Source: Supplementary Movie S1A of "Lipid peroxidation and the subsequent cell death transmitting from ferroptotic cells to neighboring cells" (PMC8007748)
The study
The authors use cultured mouse embryonic fibroblasts (MEFs) to ask whether cells undergoing ferroptosis, an iron-dependent cell death with lipid peroxidation, affect neighbours that never met the inducing drug. Wild-type MEFs are given the inducer erastin or not, the medium is exchanged, and MEFs from Kusabira Orange (KuO) transgenic mice are added.

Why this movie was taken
It is one of the control cocultures; the wild-type MEFs were not exposed to erastin. Single panel: oblique-contrast transmitted light merged with fluorescence. Red is KuO, marking the added MEFs; wild-type MEFs carry no KuO. Green is FITC-Annexin V, in the medium, used as a cell death marker. Cells are in Annexin V binding buffer with 10% serum, at 37 °C, filmed with a ×20 lens. Imaging began 1 h after adding the KuO MEFs and Annexin V, one frame per 10 min for 15 h (91 frames). No clock is printed. The white bar is probably 50 µm, as in the matching figure.

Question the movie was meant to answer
What happens to the KuO and wild-type MEFs over this period without erastin, and does any cell become Annexin V-positive?

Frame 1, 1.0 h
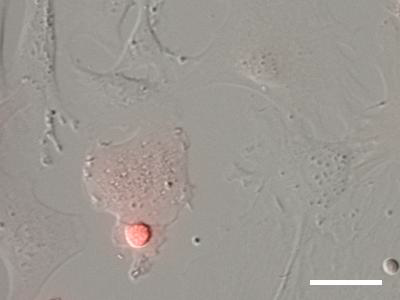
Two populations of fibroblasts share this dish: wild-type MEFs and added MEFs expressing KuO. Fibroblasts attach through integrins, spread by actin-driven protrusion and crawl. They normally keep phosphatidylserine on the inner leaflet of the plasma membrane and lipid peroxides in check, largely through cystine uptake, glutathione and GPX4. In other work, erastin blocks that cystine uptake, and unrepaired peroxidation eventually ruptures the membrane. No cell here met erastin, so this coculture tests whether mixing, the binding buffer and imaging alone harm either population. Annexin V would report phosphatidylserine exposed on the surface or reached through a broken membrane, so it marks death without identifying its type.

At the start, the cells look intact, and none is evidently Annexin V-positive. Flat, unlabelled cells, probably wild-type, have thin margins, long processes and granules clustered in the cell centre. One KuO cell has spread into a broad, granular sheet with small folds or ruffles along its edge; a few others carry weaker KuO. Against the sheet's narrow end sits a compact KuO-bright sphere, nearly 20 µm across. It is probably an added MEF that has not yet spread, its thickness concentrating the KuO signal, although a rounded unhealthy cell cannot be excluded from one frame.

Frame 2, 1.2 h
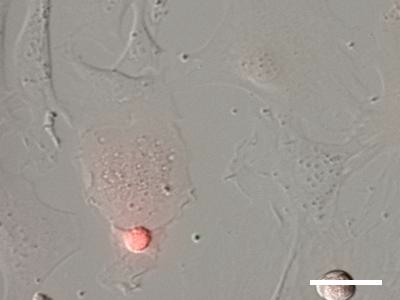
The fibroblasts are alive and remodelling their edges, and the KuO cells are still spreading. The broad KuO cell has smoothed out most of the upright folds along its upper flanks and now has a thinner, cleaner margin there. Probably Arp2/3-driven actin growth is pushing the membrane outward, and new integrin adhesions are holding it flat, so it no longer folds back as ruffles. Below the KuO-bright sphere, a narrow, granular tip has opened into a wider, thin lamella with a ruffled end. The sphere itself keeps its size and sharp outline. That lamella may be the sphere's own or belong to another cell beneath it, so whether the sphere is spreading remains open.

Unlabelled cells at the upper left have drawn in some branched processes and shifted an edge, as crawling fibroblasts do. A rounded, weakly KuO-tinted cell has appeared near the lower margin, probably settling or drifting in from the medium. No cell has evidently become Annexin V-positive.

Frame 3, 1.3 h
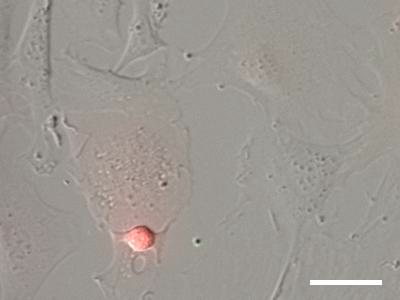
The broad KuO cell is now extending in one direction. Its corner nearest the elongated unlabelled cell has advanced roughly 10 µm in ten minutes, about 1 µm/min, a plausible pace for actin-driven fibroblast protrusion. The new lamella is thin and granule-free, with folds where the membrane has probably lifted before adhesions secure it. Inside, the granules have rearranged, as expected of a cell with active transport and cytoskeletal flow.

The KuO-bright sphere now tapers at its sides into thin KuO-positive membrane, continuous with the lamella below. This favours its being the thick body of an added MEF that is starting to flatten, although overlap with the broad cell remains possible. A ring of several micrometres in that lamella may be a circular ruffle or macropinosome.

The rounded cell near the lower margin has gone, so it had not firmly attached. Unlabelled cells keep reshaping their ruffles, and none is evidently Annexin V-positive.

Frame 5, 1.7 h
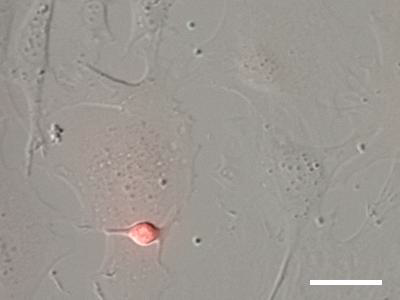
The added MEF with the KuO-bright body is attaching and polarising, not dying. Its near-spherical body has become a spindle, and the short taper on one side is now a KuO-positive process about 15 µm long. Adhesions at its tip probably hold against actomyosin tension, straightening the process as the body shifts the other way. The lamella below remains spread, and the ring within it has gone, as expected of a transient circular ruffle or macropinosome.

The broad KuO cell has smoothed the folds along the flank facing the elongated unlabelled cell, and its new lamella stays extended, suggesting it is now anchored. That unlabelled cell has replaced its ruffled end with a narrow, forked process.

At 1.5 h, two Annexin V-positive bodies about 7 µm across lay among the cells; neither is visible as a labelled body now. They were probably floating fragments of cells that died elsewhere, showing that the marker works. No attached cell is evidently Annexin V-positive.

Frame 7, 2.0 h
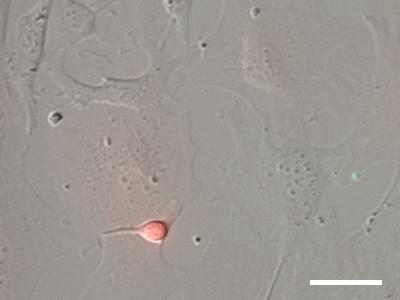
The KuO-bright MEF is pulling its body away from an anchored tail. The tail tip has stayed nearly fixed for 20 minutes while the compact body moved about 7 µm, stretching the process from roughly 15 to 25 µm. Adhesions probably hold the tip while actomyosin contraction and a pull from the opposite, thinly spread side shift the thick cell body. The body has not flattened, so I would temper the earlier "not dying": polarised movement argues for a living cell, but its spreading is incomplete.

The elongated unlabelled cell shows the next step of such a cycle. Its forked process first merged into a single thicker strand, then shortened by over 25 µm within ten minutes, probably because its tip adhesions let go and stored tension recoiled it. Its former ruffled end did not retract with it: a dense clump left there rounded up by 1.8 h into a separate refractile body about 10 µm across, which now lies at the broad KuO cell's margin. It carries no Annexin V signal and is probably a shed piece of that process.

One Annexin V-positive body, about 5 µm across, has appeared near the granular unlabelled cell facing the broad KuO cell. It is small and separate, probably a drifting fragment; the attached cells remain Annexin V-negative.

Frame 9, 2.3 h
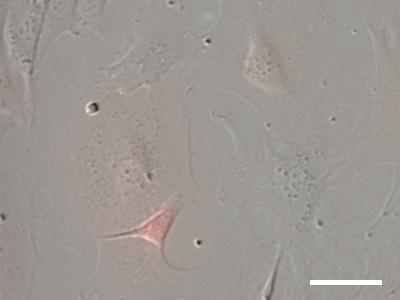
The KuO-bright MEF has now flattened its body, which settles the doubt left at 2.0 h: its round shape was a stage of spreading, not death. The sphere became angular within ten minutes and is now a thin triangle about 30 µm across. Its tail tip has hardly moved, a new arm reaches toward the broad KuO cell's flank, and a third corner runs into the lamella below. Its inward-curved sides suggest actomyosin tension between adhesions at the corners. KuO dims in the body as the lamella gains signal, so the protein is probably spread through a thinner, wider cell rather than lost, and the lamella probably belongs to it.

The granular unlabelled cell above has drawn its body away by about 20 µm, while the broad KuO cell's ruffling edge seems to have advanced about 10 µm into the vacated space; contact inhibition of locomotion may contribute.

An Annexin V-positive fragment lay beside the new arm at 2.2 h, then left. The attached cells remain Annexin V-negative.

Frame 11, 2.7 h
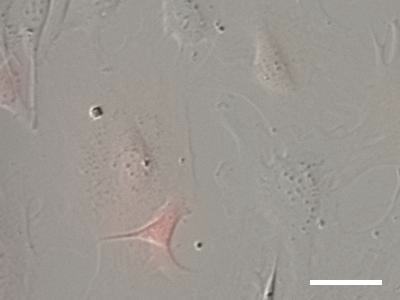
The granular unlabelled cell is alive and crawling away from the broad KuO cell. Its centre moved roughly 30 µm in 20 minutes, about 1.5 µm/min, brisk for a fibroblast. At 2.5 h its trailing edge was drawn into a concave arc with a pointed tail; by 2.7 h the tail had largely retracted, leaving short spikes. Adhesions probably released in stages while actomyosin contraction pulled in the rear. The move fits contact inhibition of locomotion but does not prove it. The ruffles I gave to the broad KuO cell at 2.3 h vanished as this neighbour left, so they may have been its margin, making the KuO cell's advance uncertain.

Another unlabelled cell, beside a weakly KuO-positive one, has narrowed its body around a nearly fixed tip, lengthening the straight tail behind it. The KuO-bright MEF keeps its three anchored corners, with a slightly broader body, so its spreading is holding. The attached cells remain Annexin V-negative.

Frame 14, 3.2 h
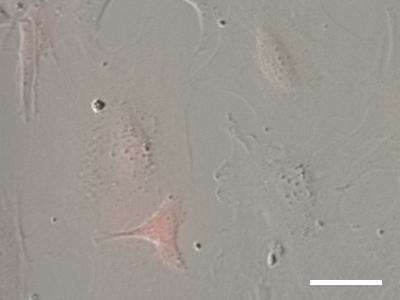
The weakly KuO-positive MEF near the upper left is migrating past its elongated unlabelled neighbour. Its broad rear narrowed into a spindle and then a slender strip, while its granular body moved away by roughly 25-30 µm in 30 minutes. KuO appeared on the far side of the neighbour's taut tail by 3.0 h, so the cell has slipped over or under that tail rather than stopping at it. Actomyosin is probably contracting the rear as the front pulls. Two parallel strands now trail toward nearly fixed ends: one continues from the KuO cell's own rear, and the other lies where the unlabelled cell's tail lay, so it is probably still that tail, now overlapped.

The KuO-bright MEF has widened its lower arm, making its concave flank straighter, and now ruffles at that corner: spreading continues. The granular unlabelled cell that was retreating has almost left view. Another on the opposite side of the broad KuO cell is ruffling actively toward it without clear advance.

At the lower margin, a tapered process held until 3.0 h, then was replaced within ten minutes by a lumpy body about 15 µm long. This may be recoil or a detached fragment; death is not shown. Attached cells remain Annexin V-negative.

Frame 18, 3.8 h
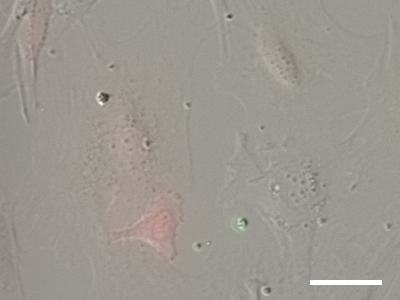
The KuO-bright MEF is shifting from a taut, three-cornered shape to a broader, fan-like one. Its upper corner opened into a ruffled lamella by 3.5 h and has kept that form, with more thin membrane between it and the tail. Probably Rac- and Arp2/3-driven actin growth is widening this side. Meanwhile the lower tip has drawn in by nearly 10 µm and the tail is shorter and wider, so the corners I called anchored are now partly releasing. An oval, probably nuclear, outline shows as the body thins.

The weakly KuO-positive MEF near the upper left has pulled its body further away. One strand from its rear still reaches the nearly fixed tip, and a second, on the line of the unlabelled neighbour's tail, ends short of that tip. The unlabelled cell facing the broad KuO cell keeps reshaping its ruffles into branched processes, without net advance.

The lumpy body from 3.0 h vanished by 3.3 h, favouring a loose fragment. An Annexin V-positive body roughly 10 µm across, absent at 3.7 h, has probably drifted in from elsewhere. Attached cells remain Annexin V-negative.

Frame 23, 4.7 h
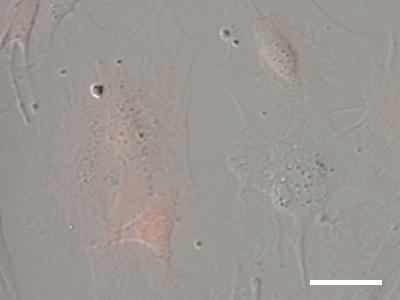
The weakly KuO-positive MEF near the upper left is drawing its rear into a fork as its body pulls away roughly another 10 µm. The long arm still reaches the fixed tip, and a new short arm of about 20 µm trails beside it, so both probably belong to this cell. A third strand, on the line of the unlabelled neighbour's old tail, broke into beads by 4.3 h and gave way to a round body by 4.7 h. Adhesions probably outlasted the stretched tail, which then pinched into membrane fragments. A pair of strands beside the granular KuO-tinted cell likewise beaded at 4.2 h, then was replaced by a round body, probably a rolled-up remnant.

The KuO-bright MEF has apparently pushed its upper lamella about 15 µm over or under the broad KuO cell. Its tail gained a slender process, also about 15 µm long, in the last ten minutes, reversing the shortening noted at 3.8 h. The unlabelled cell opposite still ruffles without net advance.

The bright Annexin V-positive body left by 4.0 h, as drifting debris would. Attached cells remain Annexin V-negative.

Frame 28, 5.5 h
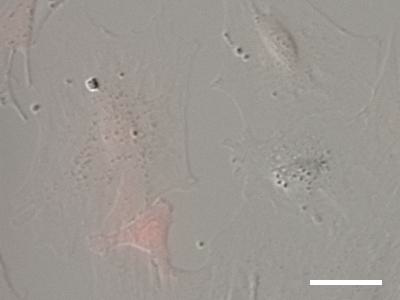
The unlabelled cell facing the broad KuO cell has released its rear while its front keeps exploring. Its roughly 50 µm tail was still extended at 4.8 h and gone by 5.0 h, leaving small remnants. Adhesions at the tip probably let go, so stored tension recoiled it. The front folded, pushed out a pointed lamella by 5.3 h, then thinned again. The granules have since bunched more tightly, perhaps because the rear contracted, but the body has moved only a few micrometres.

The weakly KuO-positive MEF near the upper left has stopped pulling away. Its rear has widened and slipped back about 5 µm, the long arm of its fork now bows between rear and fixed tip, suggesting lost tension, and the short arm has become a clear process.

The KuO-bright MEF has narrowed its upper lamella but lengthened its lower arm and broadened its tail end into ruffles.

Faint Annexin V-positive bodies at 4.8 and 5.0 h were each brief, probably floating debris; attached cells remain Annexin V-negative.

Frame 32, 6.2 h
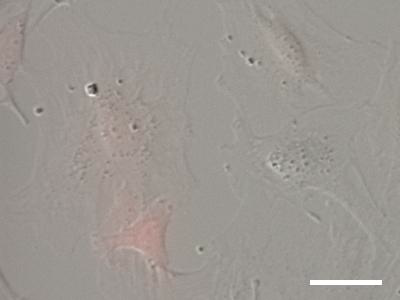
The unlabelled cell facing the broad KuO cell has reorganised after losing its tail. Its granules packed into a narrow cluster by 5.7 h, then spread into a looser wedge, so the bunching was temporary contraction. A curved margin on the side away from the KuO cell lengthened from 5.8 h to roughly 60 µm while the granular centre drew back from it by about 10 µm. It is probably the flank of a second trailing process being stretched, although a new lamella or an overlapping neighbour's edge is possible.

The weakly KuO-positive MEF near the upper left continues its reversal. The short arm of its fork is gone, and its tapered rear has slipped 20 µm or more back toward the still fixed tip; the surviving adhesion may now be anchoring its return.

The granular KuO-tinted cell has advanced nearly 10 µm, and the beaded remnant moved with it, so that remnant is probably still tethered. The KuO-bright MEF has lost much of its tail-end ruffle.

A 5 µm body beside it keeps a faint Annexin V rim, probably stuck debris; attached cells remain Annexin V-negative.

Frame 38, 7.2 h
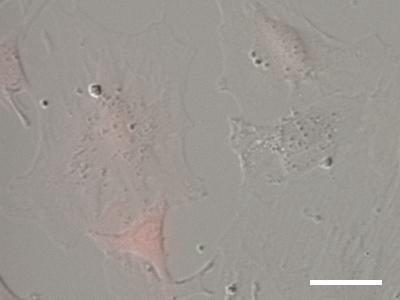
The unlabelled cell facing the broad KuO cell has shed a second tail and shifted its contents toward that cell. The curved margin at its rear straightened, then narrowed by 6.8 h into a strand with a knobbed tip, so it was the flank of a tail. The tip drew in about 10 µm by 7.0 h and roughly 40 µm in the next ten minutes, leaving the knob against the body. Its adhesions probably failed under actomyosin tension. Granules began streaming forward before the final recoil and now reach some 25 µm further into a ruffled front, perhaps pushed by rear contraction.

The weakly KuO-positive MEF slipped nearly 10 µm closer to its fixed tip, and the KuO-bright MEF sharpened into a taut triangle as its upper lamella withdrew.

A faint signal among the unlabelled cell's granules at 7.0 h did not persist, so no attached cell is convincingly Annexin V-positive.

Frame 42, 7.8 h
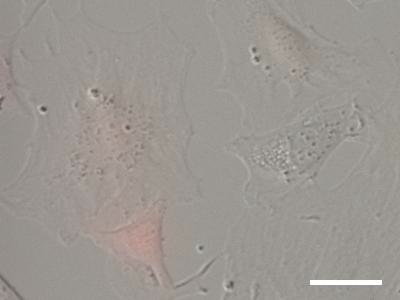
The unlabelled cell facing the broad KuO cell is rebuilding its front after shedding its tail. The ragged front drew back about 15 µm by 7.3 h while vesicles packed beside the nucleus. It had regained that ground by 7.5 h, about 1.5 µm/min, a pace consistent with actin-driven protrusion, and then settled into a smoother, concave margin without net advance. The tail knob vanished by 7.3 h, either absorbed or lost. The opposite end now ruffles too, so the cell is not committed to one direction. An oval outline around the dark spots suggests a nucleus with nucleoli, so some "granules" I described there were probably nuclear.

The weakly KuO-positive MEF did not complete its return: its body narrowed toward the edge of view, and its long-fixed tail disappeared between 7.7 and 7.8 h, probably released from its adhesion. The KuO-bright MEF holds its tense triangle.

Annexin V-rimmed bodies at 7.3 and 7.5 h were brief, probably drifting debris; attached cells remain Annexin V-negative.

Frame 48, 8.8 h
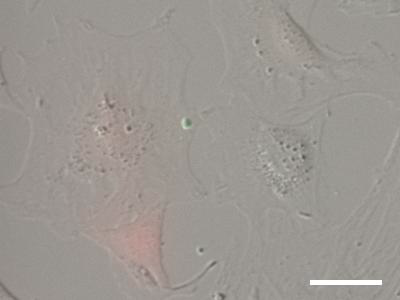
The unlabelled cell facing the broad KuO cell has now committed to one direction, toward it. Its ruffling far end smoothed by 8.0 h, then recoiled roughly 30 µm in ten minutes into a knob beside the nucleus, probably as adhesions failed under actomyosin tension. Spikes and folds crowded the opposite front at 8.3 h, and a thin lamella then spread, advancing about 15-20 µm beyond its 7.8 h margin to the edge of the KuO cell. Retraction may have freed membrane and actin for this protrusion. The body became fan-like, with a taut, concave rear between two corners and vesicles repacked around the nucleus.

The broad KuO cell is moving debris. A refractile, Annexin V-negative body held near its far margin for hours was still there at 8.5 h; by 8.7 h it had gone and a body of similar size lay over the nucleus, about 20 µm away. It was probably carried inward on the surface or after uptake, although loose rolling or a new arrival is possible.

An Annexin V-positive body about 7 µm across appeared over the gap at 8.3 h. One of similar size has sat on the KuO cell's margin since 8.5 h, probably floating debris that settled; it does not show this cell dying. The KuO-bright MEF holds its triangle, and the weakly KuO-positive MEF's body has left view. Attached cells remain Annexin V-negative.

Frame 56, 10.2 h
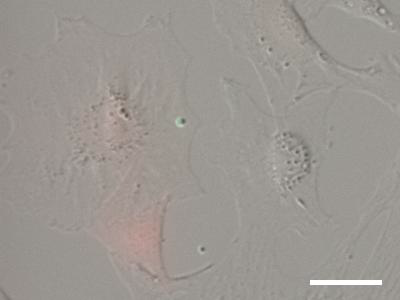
The broad KuO cell is still alive and spreading on the side away from its unlabelled neighbour. After its concave margin there folded at 9.3 h, the margin advanced roughly 10-15 µm, probably as actin growth pushed out lamella and new adhesions held it. The refractile body that reached its nuclear region at 8.7 h shifted about there, then met a long-standing dense granule and showed as a ring about 9 µm across at 9.5 h. By 9.7 h the ring was gone and two dense granules lay side by side where there had been one. This could be a body being taken up and condensed, or one breaking up or leaving from the cell's surface; a vacuole that lost fluid is less likely because the body came from outside the nuclear region. The cell kept its KuO and shape.

The unlabelled cell's commitment at 8.8 h did not last: its front refolded and seems to have drawn back, while its granules packed into a tighter crescent. Contact inhibition is possible. The granular KuO-tinted cell moved roughly 10 µm away, leaving a long, taut flank. The KuO-bright MEF remains spread.

The Annexin V-positive body wobbles but stays on the KuO cell, so it is probably stuck debris; attached cells remain Annexin V-negative.

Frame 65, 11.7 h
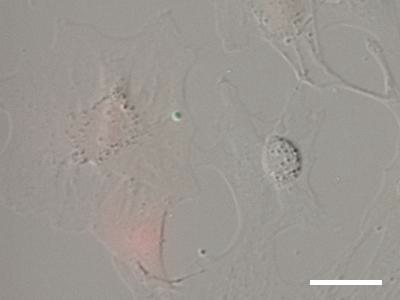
The cells here are pulling against their attachments, and none shows signs of dying. The granular KuO-tinted cell drew its body back roughly 15 µm, so its trailing membrane narrowed into strands that meet at one point above the unlabelled cell. A link from there to the unlabelled cell lengthened from about 17 to 26 µm between 11.0 and 11.3 h, then thinned to a faint thread by 11.7 h as the junction moved another 10 µm or so. It is probably a retraction fibre stretched by actomyosin tension; a cell-cell adhesion is possible.

The unlabelled cell lost the fold behind its centre by 11.0 h and gathered its granules into a sharply bounded dome. Its thin lamella stays spread, with a smooth, concave margin toward the KuO-bright MEF, so this looks like central contraction rather than detachment or death.

A crumpled, KuO-bright body at 11.2 h was brief, probably a floating cell or fragment of unknown health. The stuck Annexin V-positive body remains; attached cells are Annexin V-negative.

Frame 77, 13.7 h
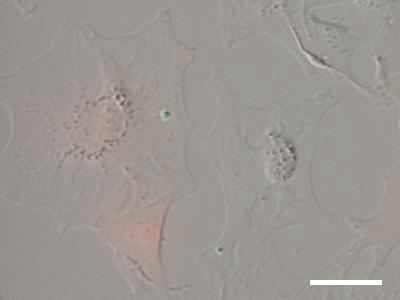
The granular KuO-tinted cell has broken free of the unlabelled cell and is leaving a tail behind. The faint thread between them parted by 12.0 h, leaving a short, curved stub that then faded. As the granular body withdrew toward the edge of view, its trailing strands gathered into one taut cable by 13.0 h. A knot on it has since stayed nearly still, while the far segment has thinned and begun to bow, probably as its adhesion weakens and tension drops.

The unlabelled cell has spread into the vacated space, its upper corner advancing roughly 15 µm, and its margin has crept nearly 10 µm toward the KuO-bright MEF. Its domed centre is unchanged, supporting central contraction over death. Another weakly KuO-positive MEF is entering nearby.

The stuck Annexin V-positive body has drifted about 8 µm toward the broad KuO cell's nucleus, probably carried by rearward surface flow. Attached cells remain Annexin V-negative.

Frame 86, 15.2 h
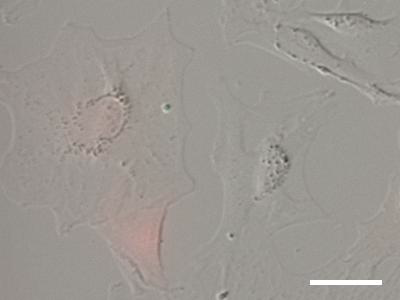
The fibroblasts are still crawling and rearranging contacts after 14 hours of filming, so coculture alone has not visibly killed them. In the cable region, a flat cell's oval centre moves alongside the cable, and a granular cell enters from 14.0 h and draws out into a spindle. The cable has stayed straight, with beads appearing along it by 15.0 h. This weakens my reading of a failing tail at 13.7 h: it may be the thick, contractile margin of the flat cell, although an abandoned tail pressed against it would look similar.

The unlabelled cell beside the broad KuO cell pulled its corner back roughly 15 µm from the weakly KuO-positive neighbour by 14.0 h. Its upper corner narrowed into an arm, and its granular dome became a wedge, probably as actomyosin tension was redistributed.

The stuck Annexin V-positive body moved about 5 µm, but not toward the nucleus, weakening the rearward-flow idea. Attached cells remain Annexin V-negative.

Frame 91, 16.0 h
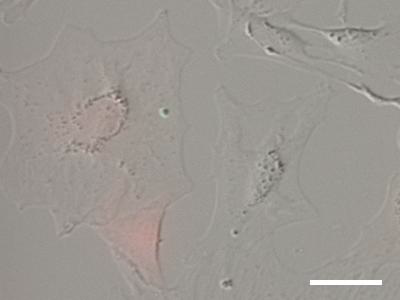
The flat cell beside the cable is crawling away from it, and its rear is being drawn out behind. Its oval centre moved roughly 12 µm and its leading corner about 20 µm, while its rear flank narrowed into a separate strand. A knot on the cable, formed as beads gathered by 15.3 h, slid nearly 40 µm toward the cell, fastest after 15.5 h. The far segment stayed put and the stretch between thinned, probably as actomyosin pulled membrane forward against a remaining adhesion. This supports the cable being largely this cell's own margin, now becoming a tail, though the far segment could be another cell's.

The unlabelled cell beside the broad KuO cell withdrew its lower corner about 9 µm, and its granules now string out behind the nucleus. Both KuO cells remain spread.

Over 15 h, no attached cell of either population convincingly became Annexin V-positive; only loose or stuck debris did. Without erastin, this field shows no spreading death, though it samples few cells.

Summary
Fibroblasts move by pushing out actin-driven lamellae, anchoring them through adhesions, and pulling the body and rear along by actomyosin contraction. Both populations appear to keep this cycle running for 15 h. The KuO-bright MEF began as a compact sphere (1.0 h), anchored a tail (1.7-2.0 h), flattened into a triangle by 2.3 h and stayed spread to 16.0 h, its peak KuO signal halving as the thick body thinned. The broad KuO cell lost its early edge folds, spread into a wide sheet, still extending around 9-10 h, and held debris on its surface. Its unlabelled neighbour recoiled successive tails (5.0, 7.2, after 8.0 h), pushed toward the KuO cell by 8.8 h, then refolded its front; its granules compacted, yet its lamella stayed spread. Other cells migrated through, crossing a neighbour's tail (3.0 h), leaving strands that beaded (4.3 h) and drawing out a cable (13-16 h). The molecular causes are inferred from known fibroblast behaviour; no cytoskeletal marker was used.

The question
Without erastin, KuO and wild-type MEFs stayed attached, spread and motile while in view, and no attached cell convincingly became Annexin V-positive. The frames at 1.0, 2.3, 5.5, 8.8 and 16.0 h show this best. Annexin V did mark drifting bodies (1.5 h) and one that settled on the broad KuO cell (8.8 h, dimmer but still visible at 16.0 h), so the marker was detectable, and a faint signal at 7.0 h did not persist. In the companion coculture without erastin, one rounded unlabelled cell became strongly Annexin V-positive while KuO cells kept crawling, so a whole dying cell is easily seen and occasional death occurs without the drug. The movie answers clearly for the cells followed throughout, but only partly for the culture: few cells are sampled, some leave view, and weak KuO makes some identities uncertain. It cannot by itself show what erastin would change.

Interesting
First, granules scattered through the broad KuO cell at 1.0 h form a ring around its nucleus by 16.0 h. If they are lysosomes or late endosomes, this could reflect nutrient limitation in binding buffer, or simply spreading. The rearrangement is clear; its identity and cause are uncertain. LysoTracker or LAMP1 imaging in buffer versus full medium would test it.

Second, the broad KuO cell may take up debris. A refractile body, probably shed by a neighbour at 1.7-1.8 h, sat near its margin from 2.3 h, lost about half its optical contrast at 7.3 h and left after 8.5 h. A similar body then lay over the nucleus, became a ring at 9.5 h and gave way to a dense granule by 9.7 h. Fibroblasts can engulf apoptotic cells (PMC5712531), but rolling over the surface would look similar. The Annexin V-positive body instead stayed near the opposite margin for over seven hours. The positions are clear; uptake is a guess. Z-stacks with a pH-sensitive debris label would test it, with phosphatidylserine masking for the Annexin V-positive body.

Third, tail strands beaded and left remnants (4.3-4.7 h). These could be passive membrane breakage or migrasomes, which form by local swelling of retraction fibres (PMC9950420). Beading is clear in a few strands; migrasomes are a guess. TSPAN4 imaging would test that, and myosin II inhibition the role of tension.

